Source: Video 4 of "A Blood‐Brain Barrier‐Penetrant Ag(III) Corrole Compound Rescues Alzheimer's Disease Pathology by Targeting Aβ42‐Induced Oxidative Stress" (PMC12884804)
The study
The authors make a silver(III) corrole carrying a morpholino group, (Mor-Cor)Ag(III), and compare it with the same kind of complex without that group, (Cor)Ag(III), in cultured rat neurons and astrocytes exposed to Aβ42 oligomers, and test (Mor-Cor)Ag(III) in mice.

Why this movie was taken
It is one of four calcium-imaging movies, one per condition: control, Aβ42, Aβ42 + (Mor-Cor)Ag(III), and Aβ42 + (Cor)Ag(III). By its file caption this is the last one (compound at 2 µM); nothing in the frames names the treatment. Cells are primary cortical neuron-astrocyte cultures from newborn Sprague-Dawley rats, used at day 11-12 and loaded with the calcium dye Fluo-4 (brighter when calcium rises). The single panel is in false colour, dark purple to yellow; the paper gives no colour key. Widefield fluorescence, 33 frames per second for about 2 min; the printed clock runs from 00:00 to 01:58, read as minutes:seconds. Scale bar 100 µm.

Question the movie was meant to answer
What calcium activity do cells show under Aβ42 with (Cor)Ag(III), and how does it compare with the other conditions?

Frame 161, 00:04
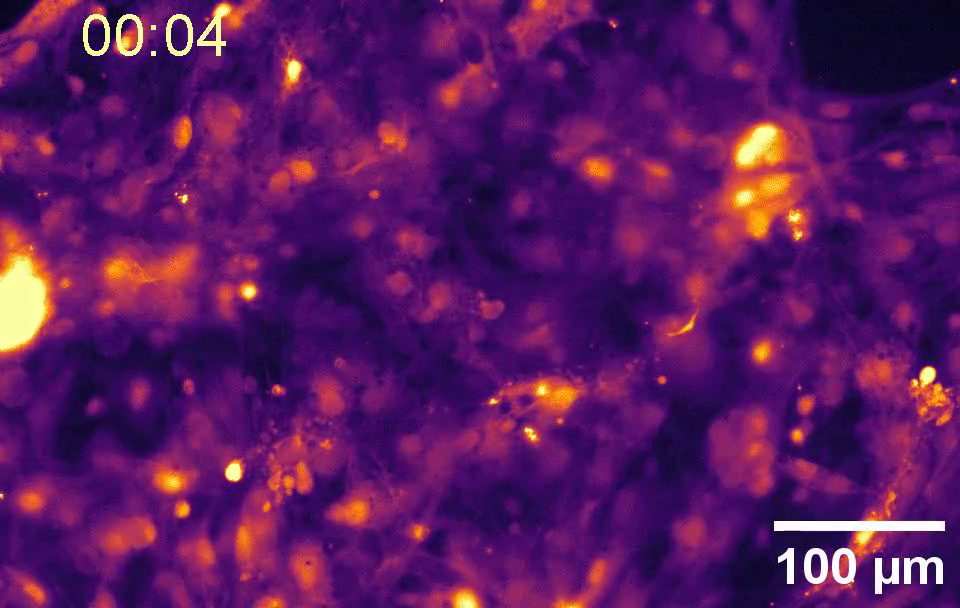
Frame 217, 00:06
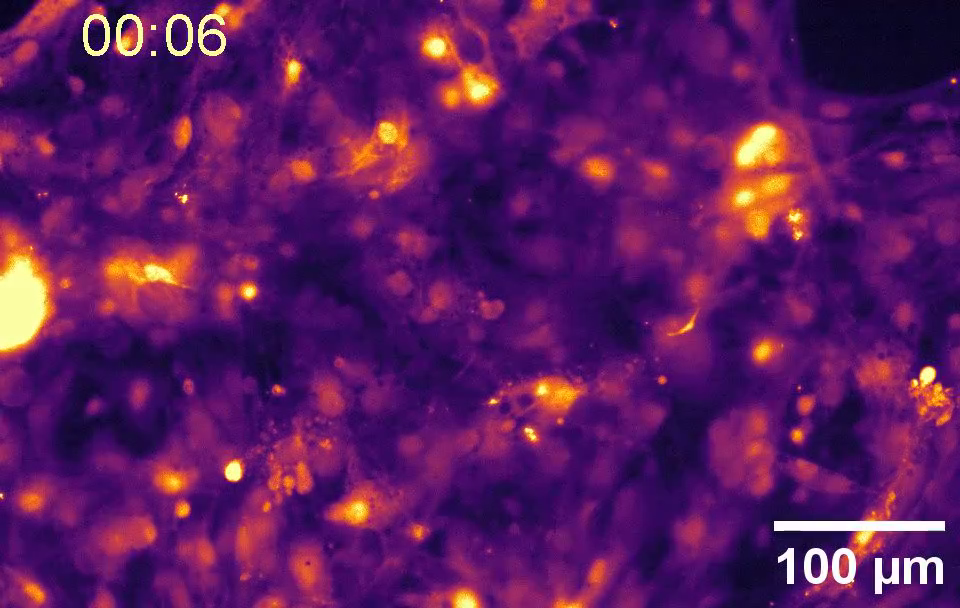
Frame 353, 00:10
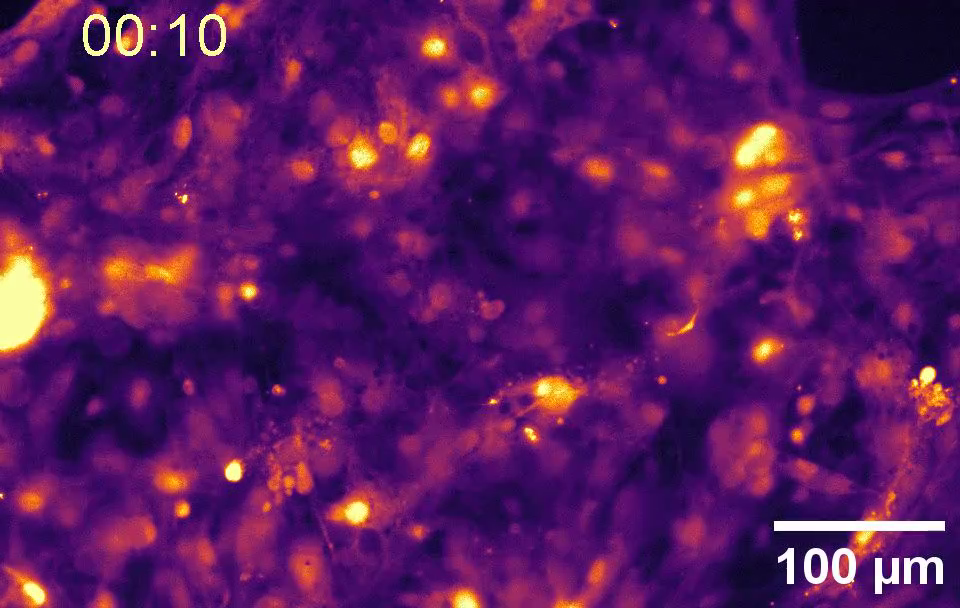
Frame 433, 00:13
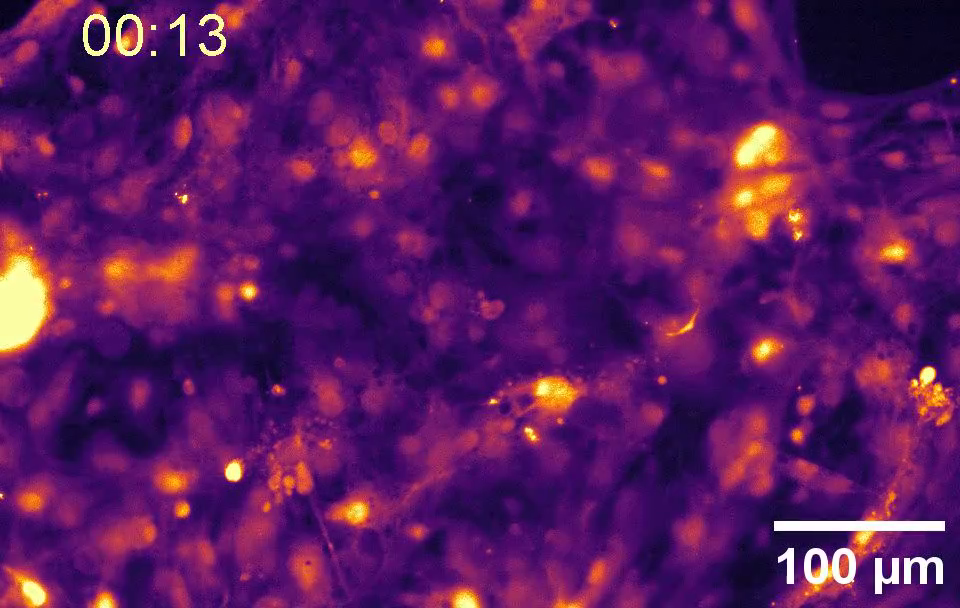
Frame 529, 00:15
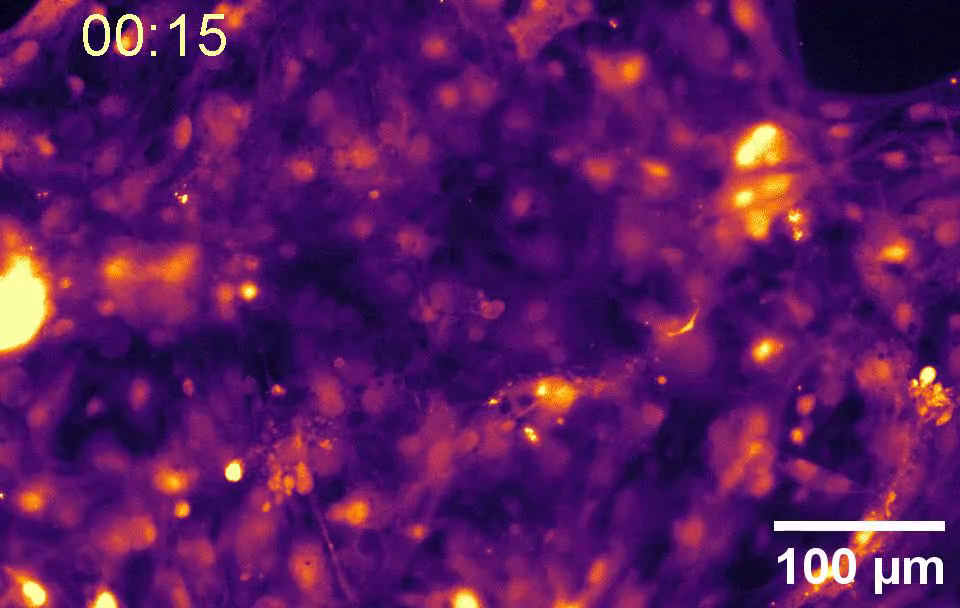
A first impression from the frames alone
Two neighbouring cells fire twice in the same order, roughly 80-85 s apart. In the frames the compact cell is raised at about 3-6 s, and the elongated cell brightens from about 16 s to a high level near 24-32 s. In the second half the compact cell is raised again at about 87-95 s, and the elongated cell follows with a high level near 97-108 s. The same leader and follower, with a lag of ten seconds or more, appear in both episodes. That lag is too long for an ordinary wave across 30 µm (9-23 µm/s in culture, PMC5640625). Inference: a fixed slow link, such as diffusing ATP or gradual IP3 passage through gap junctions, or two similar refractory times started together. The notes treated the second lag as possible coincidence and did not join it to the first episode. The elongated cell is little changed by the group event at 73-80 s, so the pairing may be selective. Two repeats are few.

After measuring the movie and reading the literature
Two cells' repeat order reflects a neighbouring wave
Two neighbouring brain cells in a dish do brighten twice in the same order, 80-85 seconds apart, but the lag halves the second time; the second cell looks instead like the last stop of an ordinary-speed calcium wave that followed the same short route both times, a repeat clearly kept for this cell alone among the 11 that could be tested.

The tests that would establish cause (blocking gap junctions or ATP, staining for cell type, recording more than two bouts) cannot be run here; what follows is timing only.

The first reader saw correctly. Cell A peaks near 5 s and 90 s, and its neighbour B, 34 µm to the right, near 27-30 s and 107 s. Both swells stand far above noise and are not drift, focus or saturation.

The interpretation, a fixed slow link from A to B, does not hold. The half-rise lag is 18-19 s in the first bout and 8-9 s in the second, in all 15 ROI and background choices, which meets the reader's own refutation test. Nor is the pairing special. Activity is raised for 30 s, low from 45 to 65 s, then returns; 55 of 145 detected cells fire in both bouts. Among the 34 with measurable onsets, a third of all pairs have lags agreeing at least as well as A and B, equally for pairs over 150 µm apart. B ranks 19th of 144 candidate followers of A. A cell lying between them is silent in the first bout. Near pairs do keep order somewhat more often (12 of 16), so distance may matter.

Maps of rising fluorescence suggest what precedes B. In 2 of 2 bouts a front leaves a large cell above, passes down a diffuse strip, lights a spot just upper right of B, and ends in B. Five stations rise in the same order: 12.4, 13.2, 14.9, 17.6, 19.1 s, then 82.8, 86.3, 87.6, 90.1, 94.9 s. The middle 54 µm runs at 12-14 µm/s, within published astrocyte-wave speeds (9-23 µm/s). The puzzling lag arises from choosing the wrong leader.

I had chosen that route by eye, so I tested it blind to my stations: random four-station routes were built backward from every two-bout cell in one bout and scored in the other. They existed for 11 of 55 cells. B kept its order in 70-72% of routes, in both directions of testing, and was the only one of 11 at 50% or more; the mean was about 15%. This favours a repeated route for B and shows it is not general. It is still modest evidence: rank 1 of 11, two passages, B second with three stations, and a local onset-map correlation of only 0.15.

The paper counts peaks and shows one trace per condition; what I read reports no waves, lags or bouts. Astrocyte oscillations at about 93 s and gap-junction/ATP waves are already described. One field per condition cannot tie this to treatment. What remains is ordinary recurrent, perhaps glial, calcium activity.

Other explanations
1. Coincidence inside two periods of raised activity, no A-B or route link (about 25%). For: firing order of 34 two-bout cells in bout 1 does not predict bout 2 (Spearman 0.095, p 0.6); 34% of their 561 pairs, and 34% of the 406 pairs over 150 µm apart, have lags agreeing within 8.6 s, slightly tighter than A-B itself (8.9 s by the same detector); 54 of 561 pairs (40 of 406 distant) also share order with both lags at least 8 s. Against: same front seen twice and the route test.
2. A fixed slow A-to-B link by ATP or IP3 (about 5%). For: same order twice; circular shifts of B match A as well in only 0.9% of cases, but shifting destroys the shared bouts; near pairs (50 µm or less) keep order in 12 of 16 against 52% of far pairs, and lags agree in 53% of 45 near pairs when censored cells are included, against 32% far, so proximity may matter somewhat. Against: lag halves; B is 19th of 144 followers of A, A 13th of 144 leaders of B; 13% of random pairs within 60 µm and 7% beyond 150 µm correlate as well; C, lying between, is silent in bout 1.
3. Similar intrinsic periods (about 4% alone; may contribute). For: intervals of 85 and 79 s, and 58-106 s in other cells. Untested: two events give one interval.
4. Artefact (under 1%): drift, focus, saturation and lamp checks negative.

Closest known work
Nearest: PMC3342170 (passages opened). NT2 neuron-astrocyte cultures; astrocytes show spontaneous pacemaker-like oscillations, mean interval 93.1 s, and mechanically evoked waves at 5.6 µm/s reduced by gap-junction and P2 blockers. Same: 80-90 s recurrence, a wave of similar order of speed. Differs: human cell line, no Aβ. Left as new: only that one spontaneous wave took the same short route twice, in one field.
PMC5640625 (opened): evoked waves in rat cortical astrocytes, 22.6 µm/s near, 9.3 µm/s far; our 12-14 lies between. Differs: mechanical stimulus.
PMC3893197 (opened): slow spontaneous transients in striatal slice, same subpopulation in repeated synchronous peaks; simultaneity, not a route.
PMC6312409 (opened): periodic intercellular waves in cochlea, 7 and 1-3 µm/s, about one per 10 min.
PMC2928752 (opened): model of gap-junction astrocyte waves.
PMC8239356 (opened): software for repeated astrocyte events; no such pair in the passages read.
PMC9247335 (opened): spontaneous avalanches in hNT astrocytes. PMC4116306 (Aβ and astrocyte transients) could not be opened.

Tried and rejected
Fixed A-to-B lag: rejected in all 15 ROI/background choices. Pair specificity: rejected against all and distant pairs. A general rule that order is conserved: cell-order rho 0.095, whole-field onset-map rho 0.07, local window 0.15; four-station routes kept at 50% or more for only 1 of 11 end cells, and 5 stations for 1 of 5 (bout 1 to 2) and 0 of 7 (bout 2 to 1). Local direction: outside the chosen window near chance (30% same, 28% reversed), inside 66% same, 19% reversed, but the window was picked after the fact and points are not independent. A fed by the same left neighbour: order differs, A 3.1 s before (290,66) 4.0 s, then (290,66) 84.2 s before A 87.0 s. Other followers and leaders: distant cells at 160-390 µm match B's lags as well or better than (315,34), e.g. mismatch 0.1 s at 194 µm against 3.3 s, so a steady lag alone is no evidence of a link. Bleaching, drift, focus, saturation do not explain it.

